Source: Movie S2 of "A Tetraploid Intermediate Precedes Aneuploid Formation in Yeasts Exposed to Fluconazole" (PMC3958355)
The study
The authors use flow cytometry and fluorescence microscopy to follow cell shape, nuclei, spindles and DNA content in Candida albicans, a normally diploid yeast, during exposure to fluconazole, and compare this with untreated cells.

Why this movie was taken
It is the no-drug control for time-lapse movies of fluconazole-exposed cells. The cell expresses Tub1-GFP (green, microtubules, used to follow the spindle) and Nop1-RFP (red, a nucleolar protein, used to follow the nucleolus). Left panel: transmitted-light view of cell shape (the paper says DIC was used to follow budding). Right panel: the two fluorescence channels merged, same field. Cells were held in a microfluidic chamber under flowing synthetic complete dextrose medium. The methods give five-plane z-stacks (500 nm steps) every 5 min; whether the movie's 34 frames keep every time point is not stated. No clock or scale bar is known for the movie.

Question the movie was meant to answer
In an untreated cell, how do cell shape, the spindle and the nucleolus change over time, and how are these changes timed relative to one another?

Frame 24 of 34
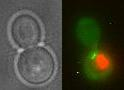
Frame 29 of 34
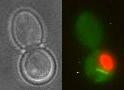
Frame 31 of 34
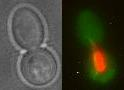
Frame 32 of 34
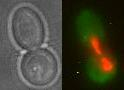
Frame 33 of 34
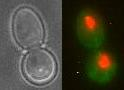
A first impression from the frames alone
Spindle moves from the neck side to the far side of the nucleolus just before anaphase, then aligns while elongating. Seen: the Tub1 bar is on the neck side or flank of the nucleolus through frame 27, at its far edge at frame 28, and beyond it at frame 29, so the nucleolus lies between spindle and neck. The bar then lengthens along the nucleolar flank (frame 30) and is near the division axis by frame 31. Established: in S. cerevisiae the spindle is usually placed and oriented near the neck before anaphase. Inference: alignment here may be produced by anaphase forces rather than required beforehand, and nuclear rotation may continue until elongation starts. Only one cell is shown, and projection and focus can mimic rotation.

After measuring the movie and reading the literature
Yeast spindle changes sides, aligns while elongating
In one untreated Candida albicans cell, the short division spindle was seen on the bud side of the nucleolus in all 22 clear earlier frames, was on the far side in the last frame before it lengthened, and lined up with the bud only as it grew.

What cannot be tested comes first. There is one untreated cell and one event, sampled every 5 min in projection, with no pole, envelope or motor perturbation. Rotation, mechanism and generality are therefore not shown, and the switch of sides appears in 0 of 5 other movies, all drug-treated.

Within this cell the first reader's observation holds. I tracked the Tub1 bar and the Nop1 mass relative to a fitted neck and mother centre. In 22 of 22 clear frames between 3 and 27 the spindle was on the neck side of the nucleolus. At frame 28 it was on the far side, and at frame 29 clearly beyond it. Its depth from the neck went 8.5, 16.9, 23.5 px and passed the mother centre, about 2 um by my scale estimate, so tilt alone is unlikely. The nucleolus moved toward the neck at the same time, which a turning nucleus would do. Channel registration and frame continuity are sound.

Spindle length was unchanged at frame 28 and had grown by frame 29. The angle to the division axis then fell from 54 to 32 to 10 degrees over frames 29-31. Alignment was thus reached during elongation in this cell; what force did it is unknown.

Several measurements weaken a stronger claim. The angle worsened from 26 to 54 degrees between frames 28 and 29. Neck-side placement was already loose at frames 16 and 21-23. Frame 26 has no focused spindle and may hide an earlier excursion. Off-axis elongation followed by alignment is seen in 2 of 5 drug-treated movies (S3, S6 upper nucleus), is only suggestive in S5, and S7 goes against it.

The source paper prints this same cell in Fig 3A: neck-side at 85 min, far-side at 140 min, labelled anaphase onset. The passages read give timing only, without comment on side or angle.

S. cerevisiae was the wrong yardstick. In C. albicans, nucleus and spindle are reported away from the neck before anaphase. The nearest opened paper, on Ogataea polymorpha, describes loose orientation corrected around elongation. What is left as new is a single timed example of the spindle changing sides relative to the nucleolus. Chance wandering explains it about as well as a link to anaphase onset. Fast three-dimensional imaging of many untreated cells would decide.

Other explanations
1. Tilt only, nucleus fixed. Against: the spindle centroid shifts about 15 px along the axis past the mother centre. For: focus lost at frame 26, no z data. About 10%.
2. Random wandering that happened to precede anaphase. For: one event in one cell, 0 of 5 repeats, earlier bearing steps up to about 50 deg, spindle roams around the nucleolus in S3. Against: 22 of 22 earlier clear frames neck-side, but autocorrelated. About 45%; it overlaps with the best explanation, differing only on the link to anaphase.
3. Astral/dynein pulling from the distal cortex as the cause. For: faint cortical spot at frame 26; dynein/dynactin mutants with position and orientation defects cited in PMC6854041. Against: astral tubules not resolved, no perturbation. About 30% as cause; untested.
4. The nucleolus moves rather than the spindle. Partly true at frame 28 (about 6 px), but the spindle moves more (8.4 then 6.6 px). About 10%.
5. Splice or misregistration. Against: matching green hole and red centroid, continuous frames. <2%.

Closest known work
Nearest: PMC5626484 (opened), Ogataea polymorpha: pre-anaphase nucleus not biased to the neck, spindle loosely oriented until shortly before anaphase, alignment corrected around or shortly after elongation. It cites Martin 2004 and Finley 2008 for a pre-anaphase nucleus away from the neck in C. albicans. Same: late alignment. Differs: species; no change of side relative to the nucleolus in the passages read.
PMC11423813 (opened), C. albicans: nucleus and spindle away from the neck pre-anaphase, short spindle, anaphase before 1.5 um, SPBs away from the nucleolus. No side switch or angle time course in the passages read.
PMC6854041 (opened), C. albicans kinesin-5; cites dynein/dynactin orientation defects. Lead only.
PMC3983083 (not opened), S. cerevisiae astral microtubule pivoting.
Martin 2004 and Finley 2008 could not be found for reading and may already describe this.
Left as new: one example, in one untreated cell, of the side switch relative to the nucleolus with its timing.

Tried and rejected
Per-frame neck detection mis-picked spots (frames 7, 12, 19, 20) and was replaced by a robust linear fit. The frame 26 automatic call was rejected as a faint cortical spot. Tilt-only, splicing and misregistration tested as above.
Repeat search in S3, S5, S6, S7, S8: S3's spindle is lateral or deep to the nucleolus but makes no neck-to-far switch; S6 upper nucleus elongates transversely while still neck-side; S7 spindles are neck-side in the frames viewed and near-aligned when elongated (against); S8 starts with spindles flanking the nucleolus and elongating by frame 3; S5 is blurred or blank around key frames. Martin 2004/Finley 2008 full text not found.

